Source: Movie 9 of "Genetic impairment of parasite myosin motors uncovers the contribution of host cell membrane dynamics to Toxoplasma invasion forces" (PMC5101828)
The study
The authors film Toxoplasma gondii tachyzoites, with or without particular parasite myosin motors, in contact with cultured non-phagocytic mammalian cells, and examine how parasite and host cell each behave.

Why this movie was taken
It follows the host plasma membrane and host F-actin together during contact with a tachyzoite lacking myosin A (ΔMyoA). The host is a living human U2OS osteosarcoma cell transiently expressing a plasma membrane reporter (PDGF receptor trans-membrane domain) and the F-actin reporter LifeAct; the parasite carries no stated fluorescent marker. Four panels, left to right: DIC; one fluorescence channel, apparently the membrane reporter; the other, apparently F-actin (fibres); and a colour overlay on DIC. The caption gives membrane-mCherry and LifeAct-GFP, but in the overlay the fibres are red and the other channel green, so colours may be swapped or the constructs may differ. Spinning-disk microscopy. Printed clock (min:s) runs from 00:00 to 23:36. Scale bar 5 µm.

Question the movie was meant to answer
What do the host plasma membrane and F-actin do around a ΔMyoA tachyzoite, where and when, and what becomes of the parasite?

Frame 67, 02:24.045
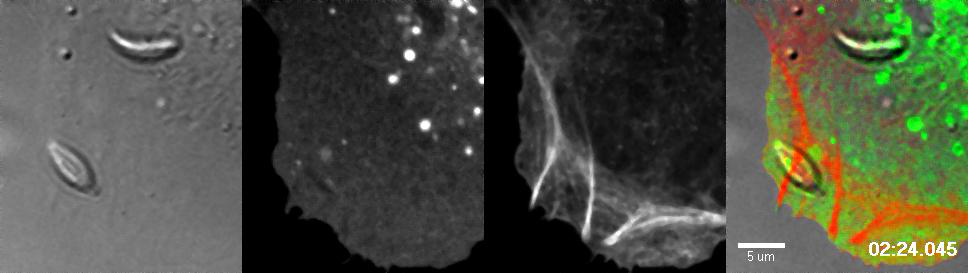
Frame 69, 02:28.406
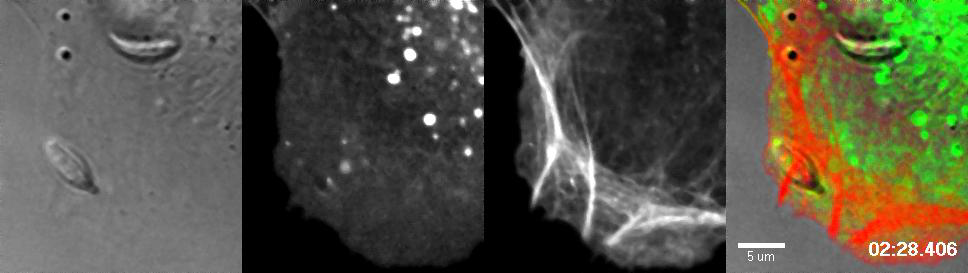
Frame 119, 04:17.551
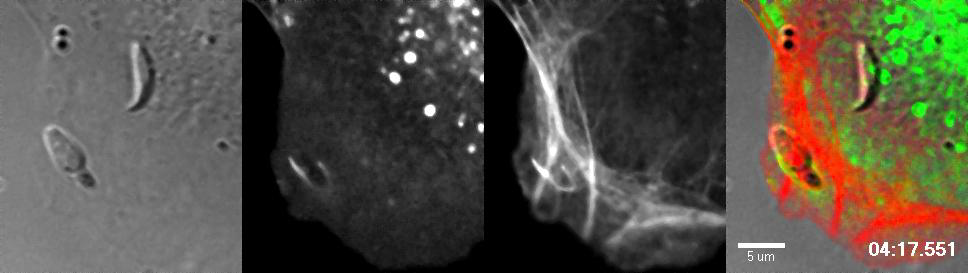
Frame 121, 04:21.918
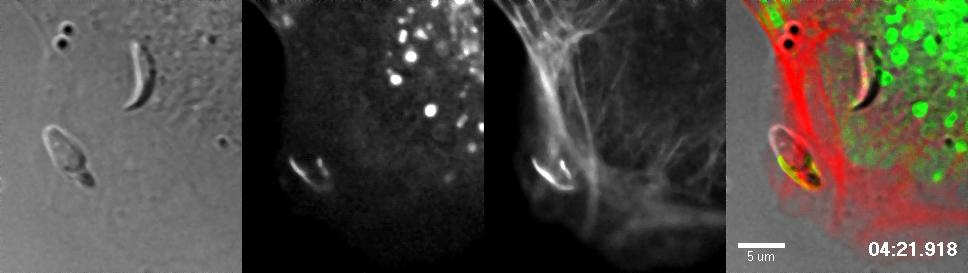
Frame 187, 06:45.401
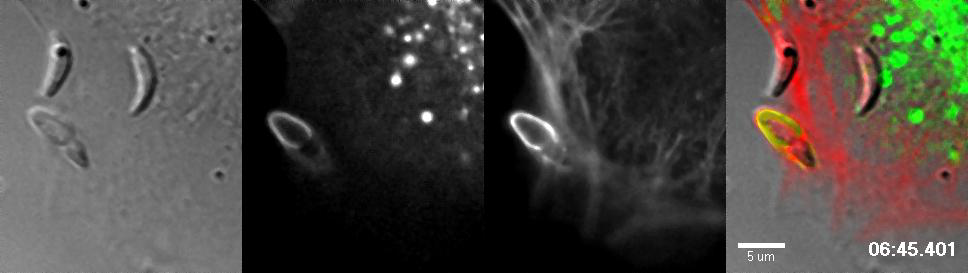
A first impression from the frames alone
Host membrane and F-actin build a two-walled cup that sweeps over a nearly stationary ΔMyoA parasite and closes behind it. Seen: a coincident F-actin and membrane spot at 02:28 becomes a hook, then two unequal walls, then a loop closed behind the parasite by 06:24, while the tip does not advance. Known: wild-type entry is driven by parasite MyoA, usually with little host ruffling. Inference: the host cortex supplies much of the visible movement, making this a phagocytosis- or macropinocytosis-like uptake by a non-phagocytic cell. Residual parasite motors or signalling could still contribute.

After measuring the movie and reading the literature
Host cell wraps a motor-deficient parasite from behind
In this recording a human cell grows a two-sided sleeve of membrane and actin over one Toxoplasma parasite lacking its main invasion motor, while the parasite backs up about 2.4-3 µm, and closes behind it, as the source paper already shows in a figure evidently made from this recording.

What cannot be tested here comes first: this is one parasite in one optical plane, with no force, 3D or inhibitor data. The movie shows geometry and timing, not cause.

The first reader saw a host cell build a two-walled cup of membrane and F-actin over a ΔMyoA tachyzoite. That core is real. Along the parasite axis the bright left wall runs from about 2.4 µm behind the tip at frame 77 to about 8.1 µm at frame 173, and both walls reach the rear between 06:11 and 06:24. The two reporters' edges differ by about 0.1 µm or less on average, and structures confined to one channel argue against bleed-through.

Four details need changing. The apparent start at 02:28 coincides with a refocus, and an apical knob is already visible in DIC. The parasite is not nearly still: its tip is carried backward 2.4-3.0 µm, depending on the readout. The left wall shortens before growing again. Most importantly, closing the loop does not finish entry: roughly half the body is still behind the constriction, and passes into a dim membrane pocket over the next three to four minutes while the bright sleeve shrinks.

All 4 of 4 other ΔMyoA entry movies opened show wrapping, by eye. In the ΔMyoB/C control, 0 of 2 readable entries do; the membrane ring grows around the entered part, though one has a diffuse patch at contact.

The best reading is that host ruffles wrap an anchored parasite and help force it into a separate vacuole. The force part rests on the paper's actin block, which nearly abolishes entry in Fig. 5a but less so in Figure S1c. Absence of dextran and insensitivity to PI3K and myosin II inhibitors argue against ordinary macropinosome or phagosome closure. Parasite traction may contribute later.

None of this is new. Fig. 3a is evidently this same recording from 02:28, separating F-actin-rich ruffles from an almost F-actin-negative invagination, with profiles and a scheme. The text reports the backward push and the folding over the zoite. The nearest independent paper, PMC3954763, had favoured a host actin role in myoA knockouts; PMC5242020 argues against passive phagocytosis.

One loose end, early F-actin loss from the closed sleeve, appears here but in neither of two other F-actin movies, and focus drift may explain it. I give it low weight.

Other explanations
(1) Sinking into a pre-existing static fold, about 3%. Against: wall edges advance about 6 µm along the body in both channels while the tip retreats. No 3D data.
(2) Refocusing creates the growth: about 3% for the whole event, but likely for the apparent onset. A refocus at frame 119-121 also falls within the event; growth over frames 137-177 has no comparable jump.
(3) Bleed-through explains the coincidence, about 3%. Vesicles and fibres stay in one panel each, and membrane-only and actin-only movies each show the sleeve.
(4) True phagosome or macropinosome sealing around the whole parasite, about 5%. Against: the constriction and two membrane zones persist after closure; no dextran, ROP2 on the inner vacuole.
(5) Residual parasite motors or junction traction contribute to later passage, about 35%. The movie cannot separate this from host squeezing; PMC3954763 records some myoA knockout entries at near wild-type speed, which favours a parasite or other contribution.

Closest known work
PMC5101828 (opened; the source): same event and interpretation, plus drugs and counts; nothing substantial is left as new except the kymograph values. 
PMC3954763 (opened in passages): nearest independent paper. myoA knockout tachyzoites enter in a stop-and-go fashion, up to almost 10 min; the authors favour a host actin role. The passages read do not describe imaging a host membrane and F-actin sleeve. 
PMC5242020 (opened in passages): argues such mutants enter through the tight junction and are not passively phagocytosed, giving the parasite the active role. 
PMC4316648, PMC3681593, PMC6893294 (abstract openings only): cortical anchoring of the junction; host Rho/Rac on the vacuole membrane; parasite F-actin during invasion.

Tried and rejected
Automatic DIC outline for the tip was off by several pixels when debris or halos joined the mask, so tips came from key frames and were checked by a dark-edge readout, which gave a smaller retreat (2.5 against 2.8 µm at frame 177). Hole detection for loop closure failed. Right-side actin before frame 121 is swamped by a stress fibre. The 0.3-max threshold failed on the left wall. No actin lead over membrane was found. No duplicate frames among the 325 kept. Brightness comparison in Movie 6 is saturated at 255 until after entry.

